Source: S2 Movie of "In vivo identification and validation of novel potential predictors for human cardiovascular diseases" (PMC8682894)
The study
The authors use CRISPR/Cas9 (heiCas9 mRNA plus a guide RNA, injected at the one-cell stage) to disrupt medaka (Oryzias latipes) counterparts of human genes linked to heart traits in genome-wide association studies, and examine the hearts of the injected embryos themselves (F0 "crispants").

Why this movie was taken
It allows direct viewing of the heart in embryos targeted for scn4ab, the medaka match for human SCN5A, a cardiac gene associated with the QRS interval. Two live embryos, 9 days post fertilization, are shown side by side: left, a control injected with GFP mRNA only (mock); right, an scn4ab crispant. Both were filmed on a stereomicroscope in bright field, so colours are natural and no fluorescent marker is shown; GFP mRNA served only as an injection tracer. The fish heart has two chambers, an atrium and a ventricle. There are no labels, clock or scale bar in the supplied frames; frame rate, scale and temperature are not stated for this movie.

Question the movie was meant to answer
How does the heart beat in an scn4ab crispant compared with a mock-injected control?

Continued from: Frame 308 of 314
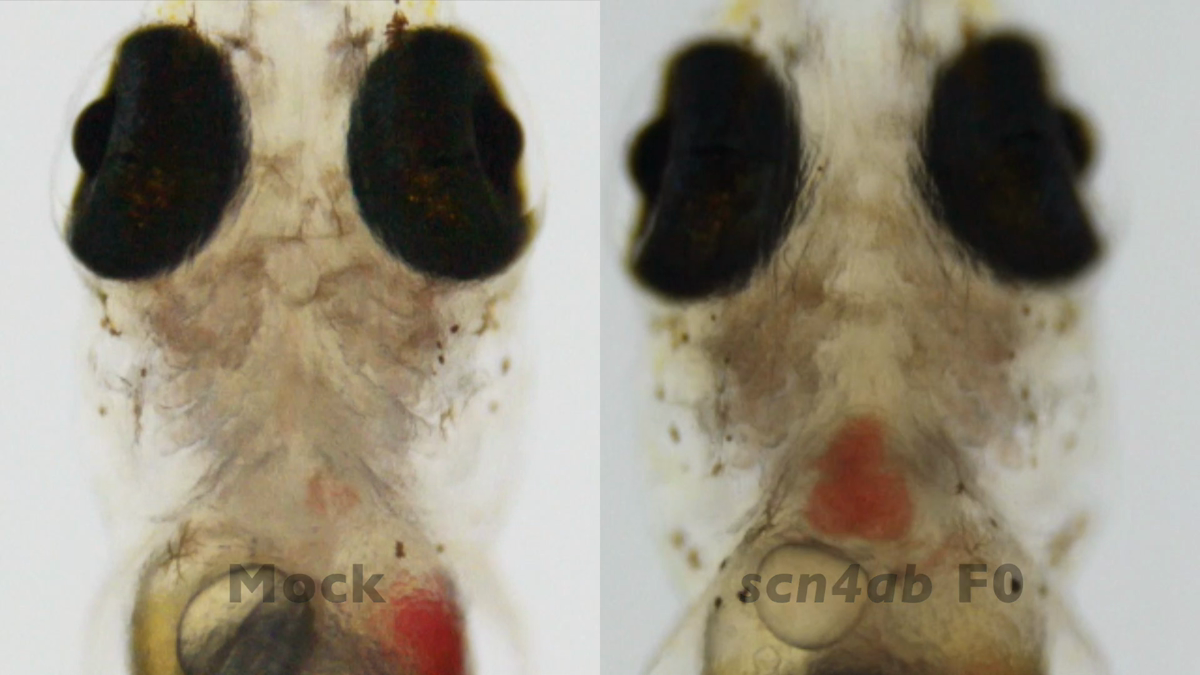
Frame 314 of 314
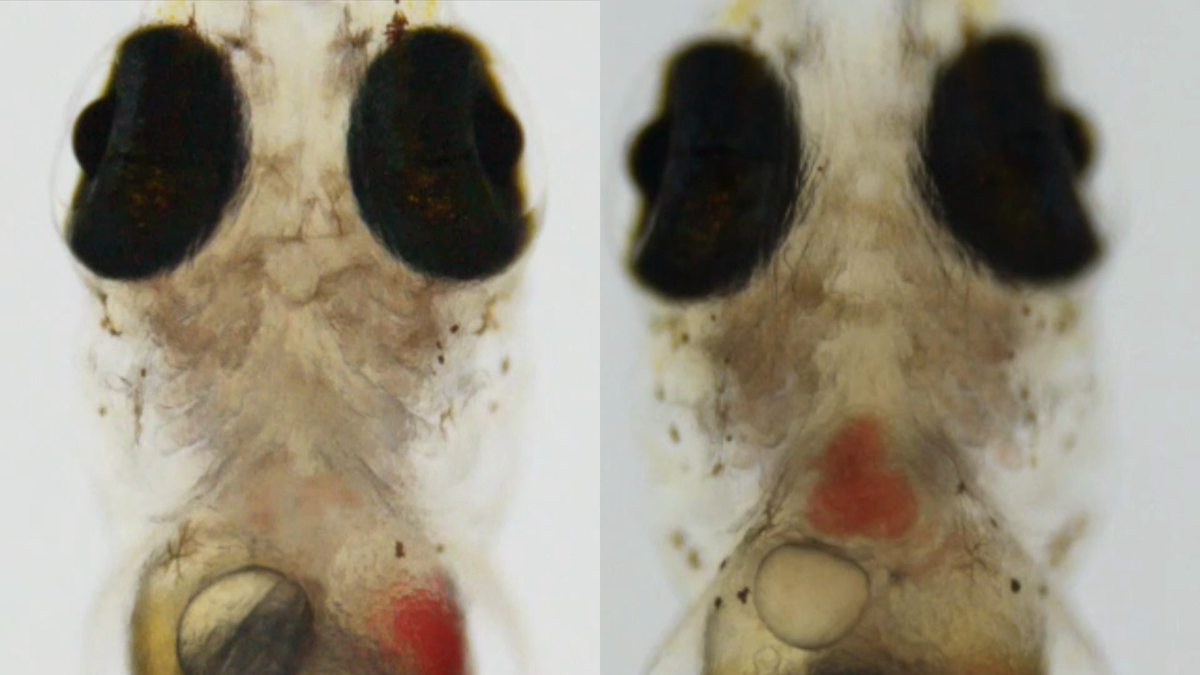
The crispant's latest atrial beat has not been answered by the end of the movie and has probably been dropped. About seven frames after the atrium emptied, the ventricle is still engorged and no blood has entered the outflow tract. In the control, ejection follows the start of ventricular filling by about seven frames, and the crispant's two ejections began about six and nine frames after an atrial beat, so a late answer just beyond the end cannot be ruled out. The ventricle keeps its size and density between atrial contributions. Faint blood behind it, toward the venous inlet, is probably returning to the atrium, which has barely begun to refill.

The control atrium holds its blood through most of the interval, then empties in the last step as a blush appears in the midline ventricle, starting another cycle at its steady rhythm.

The movie therefore ends on its main contrast: regular 1:1 beating in the control, against an active atrium with only two clear, irregularly timed ventricular ejections in the crispant. Intermittent, high-grade atrioventricular block, probably from reduced sodium current, fits best, although only electrical recordings could confirm it.

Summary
The fish heart pumps in sequence: the atrium fills from the veins and contracts into the ventricle, which ejects through an elastic outflow tract toward the gills. Excitation must spread from atrium to ventricle for this to work. Times are in frames because the frame rate is unknown, and comparing rates assumes that both sides play at the same speed.

The control repeated this sequence about every 21 frames throughout, and every atrial beat that could be followed led to ejection.

The crispant's atrium beat about every 15 to 16 frames, with 18 clear emptyings; around each ventricular stroke one more was obscured or ineffective. Each clear emptying added blood to the ventricle, which swelled in steps to about 1.75 times its starting projected area by frame 122. It ejected at about frame 130, refilled partly, and ejected again at about frame 190, emptying almost completely. Atrial beats then refilled it in steps to frame 314 without another ejection. Faint streaks in the outflow tract at the start suggest an ejection shortly before the movie began.

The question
The crispant's atrium beats regularly, somewhat faster than the control's, but its ventricle usually fails to follow. Only two ventricular ejections appeared, against 15 in the control. The movie answers clearly how these two hearts beat. Frames 1–122 show the ventricle filling through unanswered atrial beats, 122–202 the two strokes, 202–308 seven more atrial beats without ejection, the last probably dropped.

It answers the cause only partly. Intermittent, high-grade atrioventricular block fits best: both ejections began six to nine frames after an atrial beat, close to the control's delay, so they were probably conducted. The study's companion movie shows a milder 2:1 block at 5 days in another crispant and in a homozygous mutant, with two atrial beats per ventricular beat, which makes a mere injection effect unlikely. Reduced sodium current is a plausible reason. Blood movement cannot show electrical activity, brief weak ventricular twitches could be missed, and one probably mosaic embryo cannot establish the typical effect.

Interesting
1. The crispant's atrium keeps beating while its ventricle fails. In trout, sodium channel transcripts are about twice as abundant in atrium as in ventricle and appear lowest in the ventricular part of the atrioventricular canal (PMC7895799), so the path to the ventricle may have the least reserve. Atrial muscle may also retain a related channel or contain more unedited cells. The chamber difference is fairly certain, its cause unknown. Optical voltage and calcium mapping, chamber-specific genotyping and stable mutants could separate these.

2. The rare ventricular strokes are large, but the longer pause did not give the more complete one. The first, from the fullest state, left more than a quarter of the projected area; the second, from a smaller filling, left about 5%. Overstretch, or fewer muscle cells recruited in the first stroke, could explain this. I am fairly sure of the difference, but projected area is not volume and there are only two strokes. High-speed volumetric imaging with calcium sensors, while pacing control hearts after imposed pauses, would test this.

3. The crispant's head and eyes look broadly well formed, with no obvious gross swelling, despite sparse output. Zebrafish embryos survive several days without circulation (PMC7554775), so diffusion through the skin may supply enough oxygen, or the block may be recent or episodic. Confidence is low from one view. Repeated imaging from the first heartbeats, with blood-flow measurement and survival under low oxygen, would distinguish these.

